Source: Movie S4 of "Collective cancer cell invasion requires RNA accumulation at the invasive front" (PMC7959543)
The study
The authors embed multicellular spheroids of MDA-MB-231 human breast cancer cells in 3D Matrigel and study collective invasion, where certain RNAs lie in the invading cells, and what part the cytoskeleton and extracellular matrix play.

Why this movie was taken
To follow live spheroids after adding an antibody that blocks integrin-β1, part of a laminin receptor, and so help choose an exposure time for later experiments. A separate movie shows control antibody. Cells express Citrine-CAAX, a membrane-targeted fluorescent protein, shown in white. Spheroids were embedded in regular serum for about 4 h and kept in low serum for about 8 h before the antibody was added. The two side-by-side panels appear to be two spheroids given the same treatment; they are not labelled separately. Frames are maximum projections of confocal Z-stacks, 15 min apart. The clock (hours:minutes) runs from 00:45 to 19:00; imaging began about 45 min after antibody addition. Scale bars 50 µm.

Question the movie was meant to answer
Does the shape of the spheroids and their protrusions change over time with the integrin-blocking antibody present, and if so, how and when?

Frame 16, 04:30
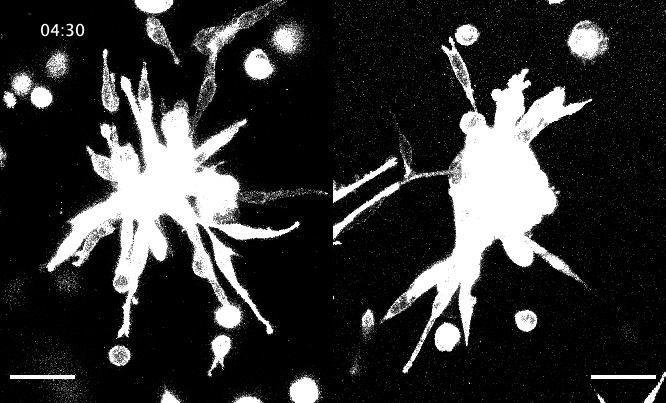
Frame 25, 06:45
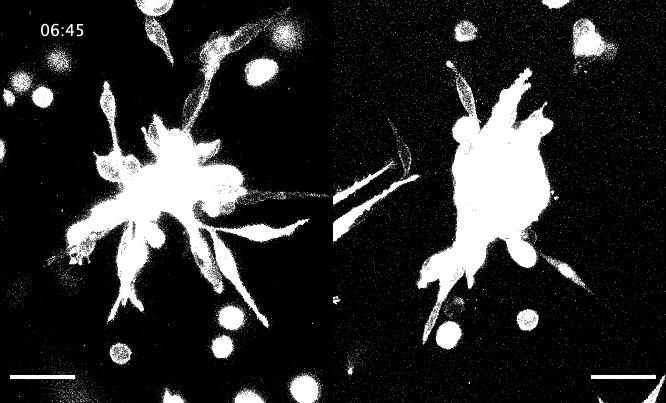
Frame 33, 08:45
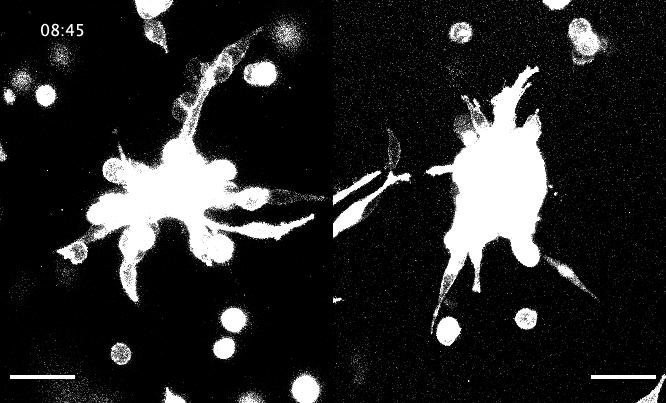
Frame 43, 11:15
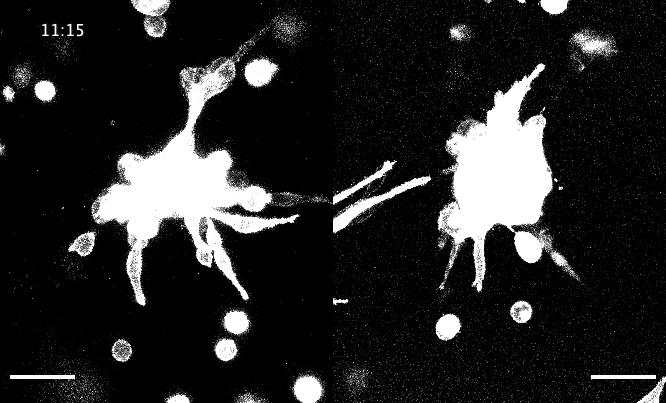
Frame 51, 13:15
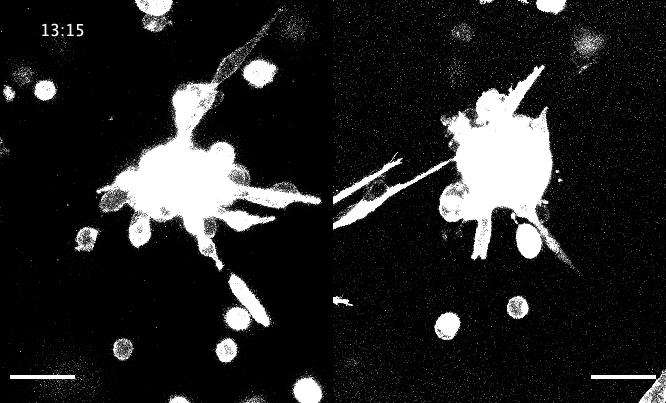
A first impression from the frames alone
A bridge to neighbouring cells is made and lost about four times at nearly the same flank site. Seen: contact in projection is present around 03:15-06:00, 09:00-10:00, 11:30-14:00 and 16:15-18:00, with clear gaps between. At 19:00 a faint process and a short core spike face each other again. The notes describe single episodes, not the recurrence. In some episodes the core sends out a spike and in others the neighbour does most of the extending. Inference: a lasting matrix track, a left-behind membrane tether, or local attraction may guide repeated contact, while blocked β1 keeps each contact from maturing. Chance re-encounter of two nearby active fronts is the plain alternative.

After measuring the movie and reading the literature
Cell bridge to a neighbour repeatedly breaks, reforms
In one of two tumour spheroids filmed with an antibody that blocks integrin-β1, a thin bridge to neighbouring cells formed and came apart four times in 19 hours on one flank; both such bridges and repeated attach-detach contacts are already described for tumour cells, and the antibody's part is untested.

What could not be tested comes first: there are no Z-planes, no matrix image and no second membrane colour, so true contact, depth and a laminin track remain open. What tests exist do not tie the effect to the antibody.

The sighting itself holds. One treated spheroid faces two long neighbouring strands, and a bridge between them forms and parts four times. In projection, contact occurs at 04:15-06:00, 09:15-09:45, 11:30-13:45 and 16:15-16:45, the last trailing as a faint link to 17:45. The gaps between reach about 40, 19 and 15 µm. The count is four at three thresholds; the durations vary.

The episodes differ. In the first, a fine thread appears at frame 10 and thickens into a broad bridge before parting. In the second, a core spike and a neighbour process meet. In the third and fourth, the neighbour strand, waiting close by, does most of the reaching. Each separation widens by at least 11 µm in one 15-minute frame, which suggests tension (inference). The site is only roughly constant: within 15 µm in height, but turning about 35° around the shrinking core.

A dim line lay along the old path for about an hour after the first break. After the third break some frames show none, yet contact came back. A remnant may help but cannot be shown to be required.

Blocked integrin is a weak cause on these counts. In the other treated spheroid, a neighbour touched briefly, parted, then joined at frame 22 and remained joined wherever it could be measured. With control antibody, one cell came within 3 µm, failed to join and withdrew; another group touched for some hours and then came apart without rejoining. Cycling is thus 1 of 2 treated pairs against 0 of 2 control pairs, too few to compare.

The paper uses the movie to choose an exposure time; its text and the figure for this experiment, SI Fig. S5, do not mention a bridge. The nearest known work describes thread-then-cable bridges between tumour aggregates, stopped by anti-β1 (PMC4366230); MDA-MB-231 cells are also known to attach and detach repeatedly (PMC4221723). What remains new is narrow: one bridge, begun after anti-β1 was added, that failed four times. I favour ordinary probing by facing fronts (about 0.6).

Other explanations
These overlap and need not sum to 1.
1. Guidance by a remnant thread or trail (0.2). For: after break 1 a dim line stayed along the old path at frames 23-27 (3-12 SD above parallel lines), down to 2 SD at 29, one frame before the core spike; a trail at 70-71. Against: after break 3 frames 55 and 58 are null and 54 and 57 marginal, yet contact returned at 63. Testable in 2 of 3 gaps at most: support in 1, not in the other. The 39-42 gap was not clean. Laminin track untested.
2. Local attraction or contact-induced outgrowth (0.25). For: thread first, then thick bridge; core spike facing neighbour. Against: no directional statistics.
3. Blocked β1 stops contacts maturing (0.1). Against: in the same treated movie the left neighbour touched briefly at frames 4-5, parted, joined at frame 22 and remained joined in every measurable frame to 71 at threshold 90; in the control one pair never merged and the other came apart. For: the paper shows invasion failing under antibody.
4. Projection overlap at different depths (0.15). Against: tips align end to end, the junction thickens then parts. Not decisive; in episode 2 a dim process and a bright strand lie side by side.
5. One tether that never broke (0.07). Against: null frames 55 and 58, while the 11-13 thread gives a peak about 95 over about 5. Clipping could hide a very dim thread.

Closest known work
PMC4366230 (opened, passages): tumour aggregates in Matrigel; thin filopodium, opposing probe cell, thick cable that contracts; random probes that extend and contract. Same: sequence seen in episodes 1-2. Differs: other cell lines; bridges end in coalescence; anti-β1 completely blocked coalescence and formation of facilitator and probe cells. What is left as new: bridging begun after anti-β1 was added, and one bridge failing four times. Timing of antibody and cell line differ, so this is not a contradiction.
PMC4221723 (opened, passages): MDA-MB-231 cells repeatedly attach to and detach from MDCK spheres. Same: recurrent contact by the same cells. Differs: other partner, no antibody.
PMC10605924 (opened, passages): spheroid protrusions 30-100 µm extend and retract at about 21-25 µm/h and depend on integrin; no cell-to-cell bridge in passages read.
PMC6590889 (opened, passages): MDA-MB-231 aggregation with fibroblasts in Matrigel. PMC6601557 (integrin α3β1 in aggregation) could not be opened. PMC13237313 and PMC5180355: openings only.

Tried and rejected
Landmark drift correction: the two round cells move independently. First tether test: null lines crossed other structures and the tip finder took the wrong strand in several frames; replaced by checks. Trail values at 59-61 and 73-74 not used, since spikes or processes lie on the line. Control lone-cell gap fails before frame 15, after 63 and at 39-40. Control group: apparent contact at frames 2-10 in a check is rejected, because the spheroid's own strand enters the search box and a check shows a gap at 3-10; halo from saturation makes its small gaps of 6-11 px uncertain. Treated left pair at threshold 50 flickers in contact from frame 1, so its joining time depends on threshold.

